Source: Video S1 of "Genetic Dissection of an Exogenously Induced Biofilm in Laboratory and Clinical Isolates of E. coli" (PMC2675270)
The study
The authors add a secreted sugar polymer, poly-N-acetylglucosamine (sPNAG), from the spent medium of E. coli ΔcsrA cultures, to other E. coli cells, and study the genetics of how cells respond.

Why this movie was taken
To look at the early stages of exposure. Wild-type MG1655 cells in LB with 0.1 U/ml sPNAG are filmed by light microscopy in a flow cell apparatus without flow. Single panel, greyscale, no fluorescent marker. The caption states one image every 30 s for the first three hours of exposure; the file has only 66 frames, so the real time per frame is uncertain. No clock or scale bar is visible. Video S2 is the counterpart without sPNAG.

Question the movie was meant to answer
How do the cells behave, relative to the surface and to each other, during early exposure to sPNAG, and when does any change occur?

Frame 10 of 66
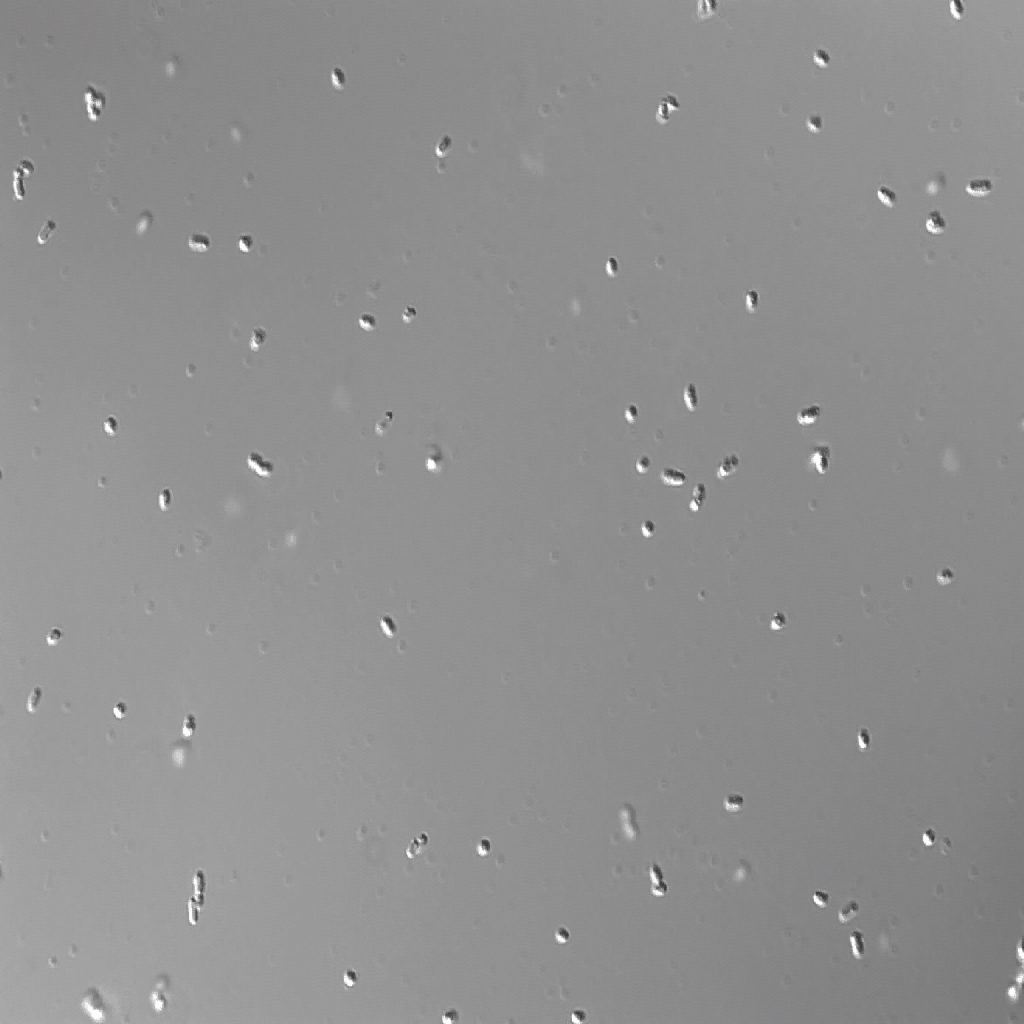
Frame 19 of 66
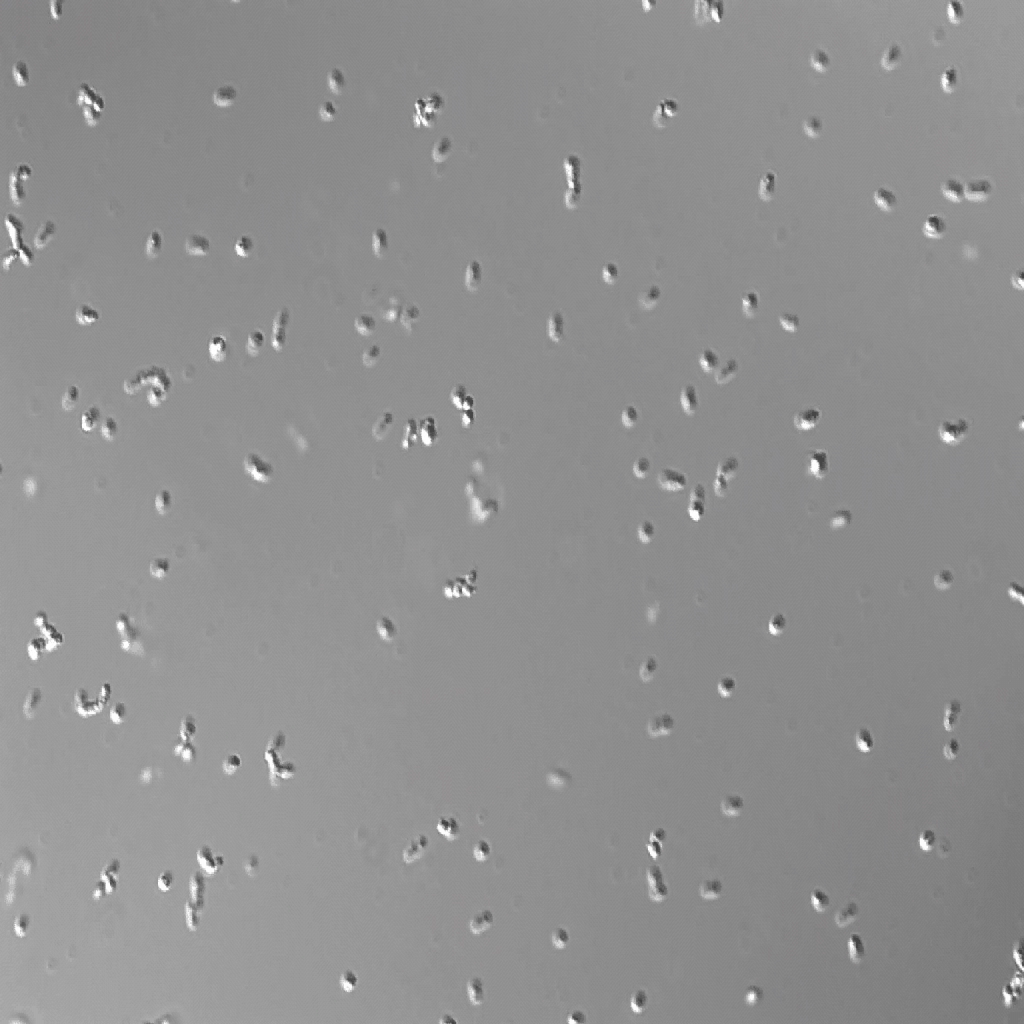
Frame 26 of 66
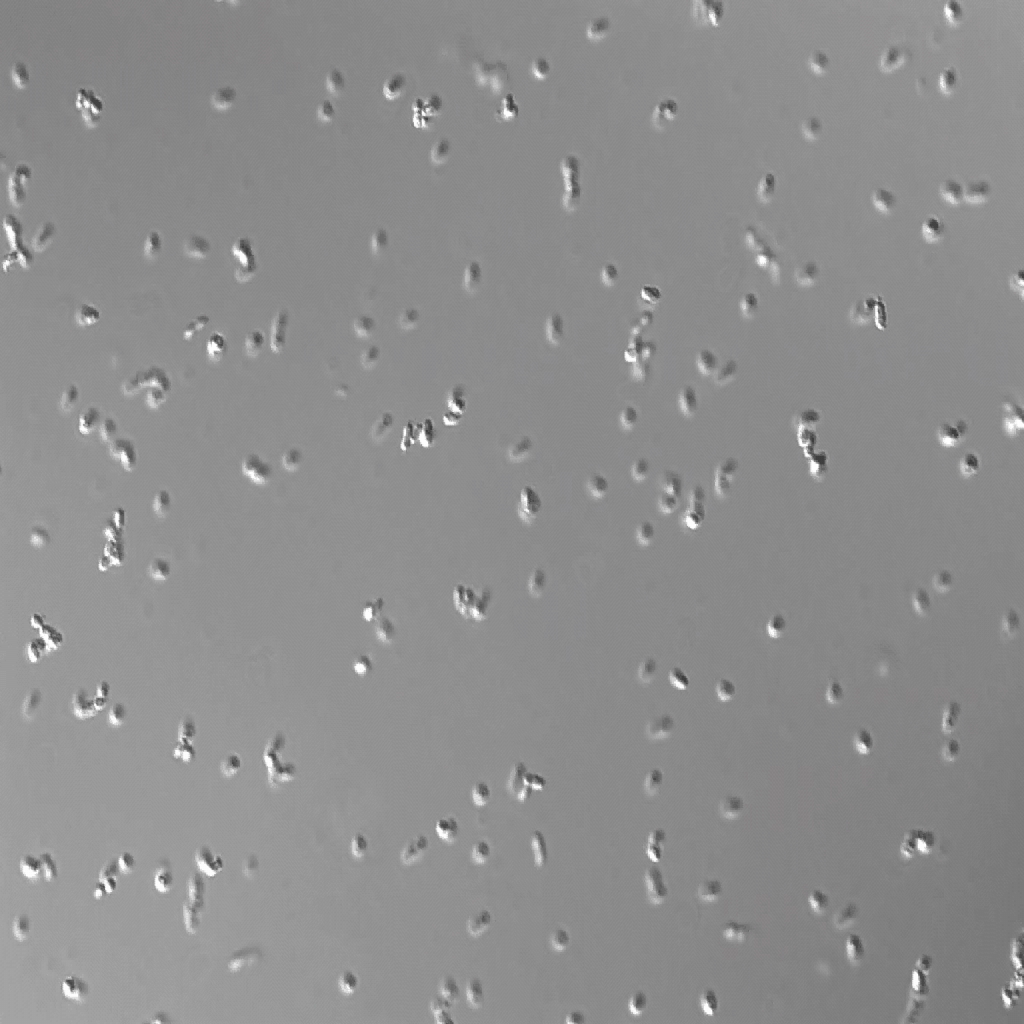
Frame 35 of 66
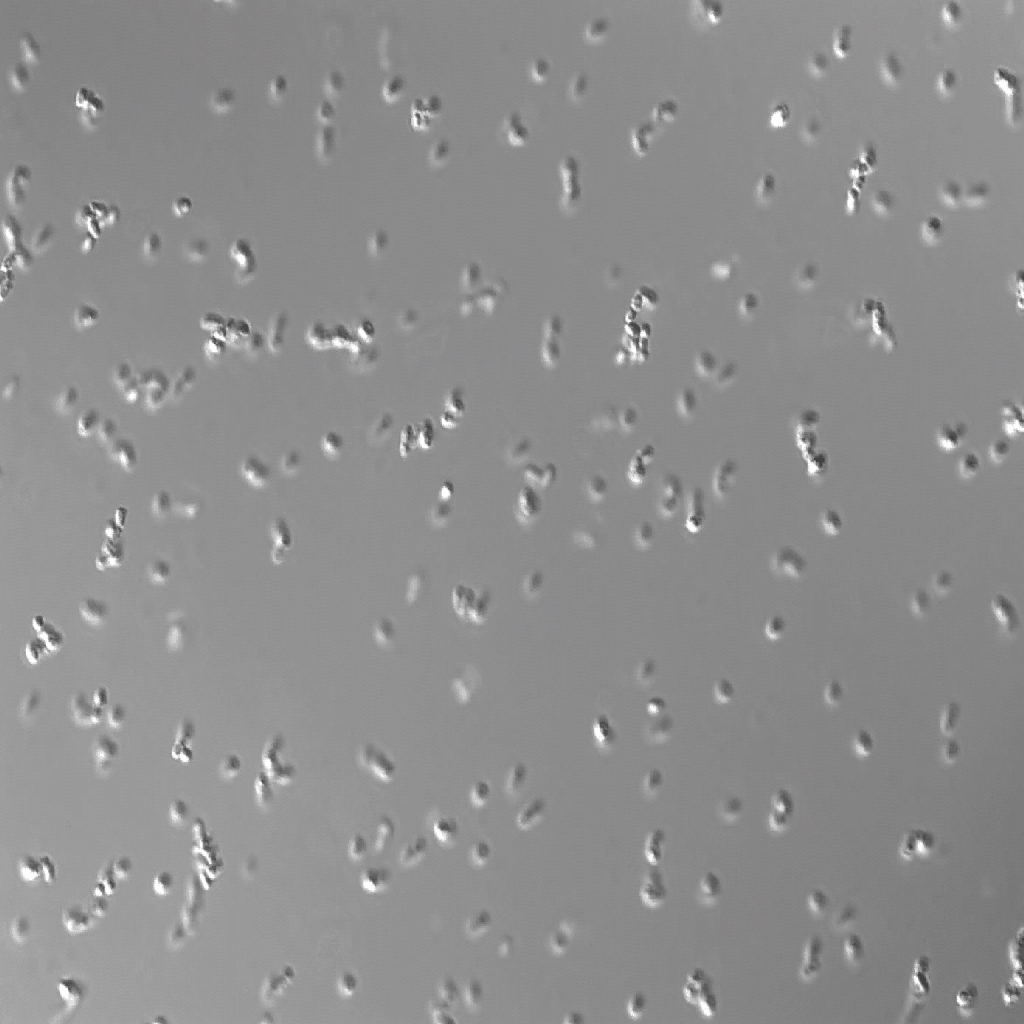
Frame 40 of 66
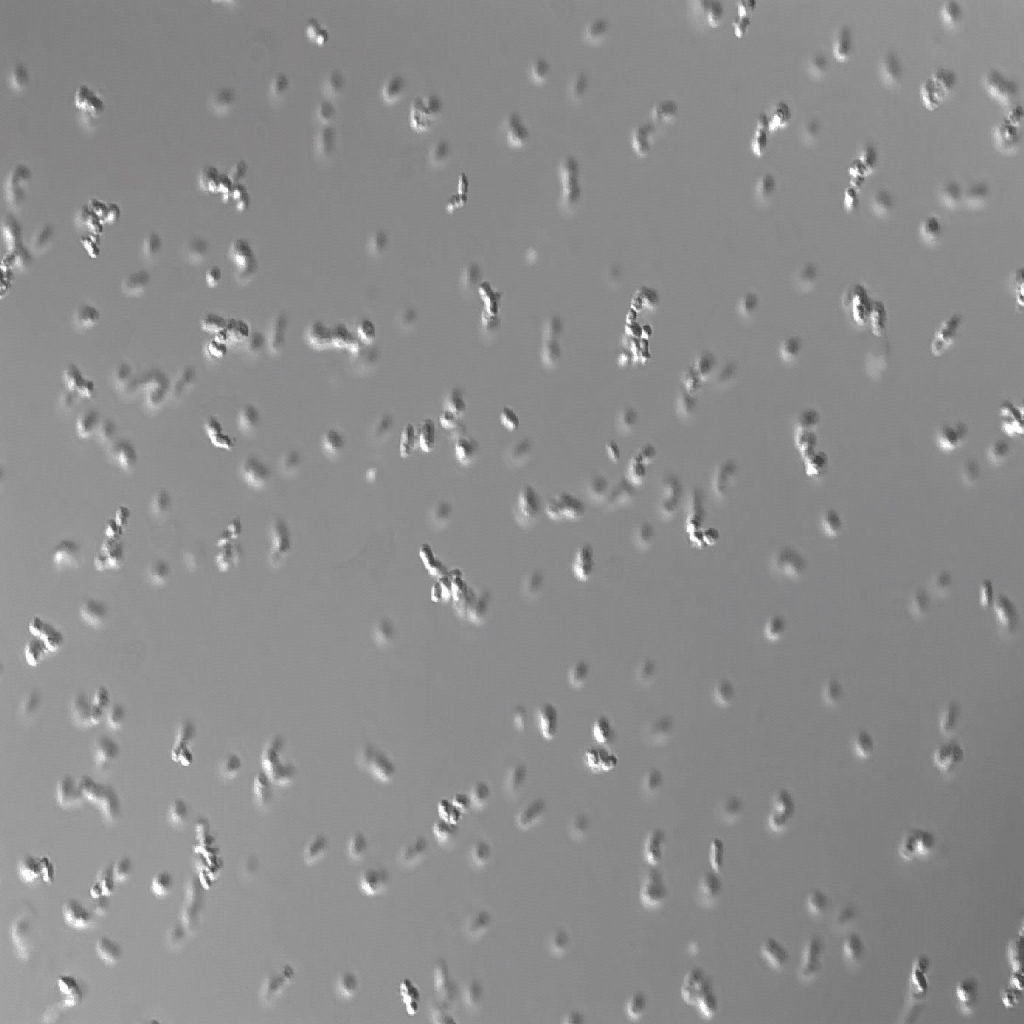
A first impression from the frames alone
Multicellular clumps arrive after singles, the reverse of simple sedimentation, so assembly probably continues in suspension during filming. Seen: the first landings are mostly single cells. Joined chains and knots become common by about frame 19, and dense groups of ten or so cells still come into focus at frame 66. Established: denser or larger aggregates normally settle faster than single cells. Inference: clumps present at the start should have landed early, so their late arrival suggests cells were aggregating in the fluid while the movie ran. The unseen bulk may then be the main site of the polymer effect, with the surface only sampling it. Fewer single landings over time would also fit the free-cell pool being used up, although the rising focus could contribute.

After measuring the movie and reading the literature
Bacteria landing mid-movie are more often clumped
In one movie of bacteria with an added sugar polymer, 34 of 59 arrivals on the glass at mid-movie were pairs or clumps, against 18 of 56 early on; this fits continued sticking in the liquid, but the cause is untested and the trend does not continue to the end.

Three tests this claim needs could not be made. Arrivals without polymer cannot be scored, because the two other files decode identically and their field jumps. The bulk was not sampled. Frame interval, chamber depth and time since mixing are unknown. The cause is therefore untested.

When bacteria meet a sticky polymer, clusters on glass can arise from cells that land singly and collect others, or from cells that join in the liquid and land together. The first reader proposed that clumps arrive late, so joining continues during filming.

A limited shift is seen in one field. Arrivals on clear ground were shuffled and scored without the frame number. Units of two or more cells were 18 of 56 at frames 4-15, 34 of 59 at 16-33 (p=0.009) and 28 of 60 at 34-64. Size correlates with frame to frame 33 (0.32, p=0.0004) but not over the whole movie (0.10, p=0.20). Most of the shift is fewer single landings (p=0.001); the clump landing rate did not rise significantly (p=0.45).

Focus is a serious rival. Cells on the glass blur throughout, and from frame 34 sharp arrivals are 91% multicellular while blurred ones are 19%. Pasted test objects were recovered about equally for singles and clumps through frame 33, and sharp arrivals alone rise from 33% to 68%, so focus does not readily explain the mid-movie shift. Later clumps are under-detected, so no late trend can be claimed. The ten-cell knot at frame 66 is real but is one event.

Of 253 drifting bodies, 56 had two or more cells. Three or more: 1 of 66 before frame 16 and 12 of 122 at frames 16-39 (p=0.035). The sharper subset is not significant and frames 16-21 were lowest. One branched chain was seen drifting before it settled. About four isolated cells in one crop did not visibly grow, which argues against division and hints at UV-killed cells.

Inference: settling of a fixed, uniform mixture should not raise the clump share, so continued joining plus loss of singles is favoured at about 50%. Slow flow bringing in ready-made clumps is not excluded, and groups also grow by accretion on the glass. Calling the bulk the main site goes beyond the data.

The paper reports incorporation of new cells and stronger cell-cell binding, and Figure 1 shows flecks in polymer tubes; arrival size was not found. PNAG clumping in liquid is known from an overproducing E. coli mutant, and seeding by aggregates from P. aeruginosa. What is left is a modest count, a new case of a known kind.

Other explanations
1. Moving focus and crowding select tall clumps (about 20% as the main cause). For: from frame 34 sharp arrivals are 91% multicellular and blurred ones 19%. Against: recovery of singles and clumps is nearly equal through frame 33, and the share rises among sharp arrivals alone (33% to 68%). It is probably a main reason for the impression at frames 40-66.

2. Clumps made before filming or elsewhere drift in late on slow flow (about 20%). For: bodies move far between frames and the time since mixing is unknown. Against: nothing specific; this movie cannot exclude it.

3. Single cells are lost by capture on attached bodies, with no joining in the fluid (about 8% as the only cause). For: groups on the glass grow by accretion, the shift is mostly fewer single landings, and landings on occupied ground are not counted. Against: some drifting bodies are themselves multicellular, and clear ground falls only from 0.95 to about 0.81 by frame 33.

4. Cell division in the fluid (about 2%). Against: arriving knots are irregular and branched, and the few isolated cells examined do not grow.

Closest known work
Nearest: PMC3571907 (opened). An E. coli C mutant lacking PNPase over-makes PNAG and clumps in shaken liquid, settling on glass. Same polymer and aggregation in liquid; differs in being self-made by living cells. Left as new here: only a count of unit size at arrival over time with added polymer, in one movie.
PMC2675270 (source, opened): same polymer and cells; incorporation of new cells and flecks in tubes; no size-resolved arrivals found.
PMC4807362 (opened): P. aeruginosa aggregates preformed in liquid seed flow-cell biofilms; other species, no added polymer, focus on later fitness.
PMC9966259 (opened): B. subtilis aggregates in suspension on eDNA; other species and glue.
PMC10491771 (opened): the cationic polymer polyallylamine aggregates E. coli on mixing; no surface arrivals in the passages read.
PMC4774936 (not opened, abstract opening only): simulations of biofilms started from aggregates.

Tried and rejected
Whole-frame drift as the cause: shifts are at most 0.3 px per frame. Mask area as a size measure: rejected because blur enlarges single cells. A first focus test picked debris pits rather than cells and was redone on cells. An all-change count of one-frame bodies included wiggling attached clusters and was replaced by bodies over clear ground. Arrival scoring in the control was dropped because its field jumps. Limits: one reader, scored once, no repeat scoring; blur and context could partly reveal time; the pooled frame ranges were chosen after seeing the bins; p values are not corrected for multiple tests; arrivals onto occupied ground are not counted. No coagulation-plus-settling model was run.

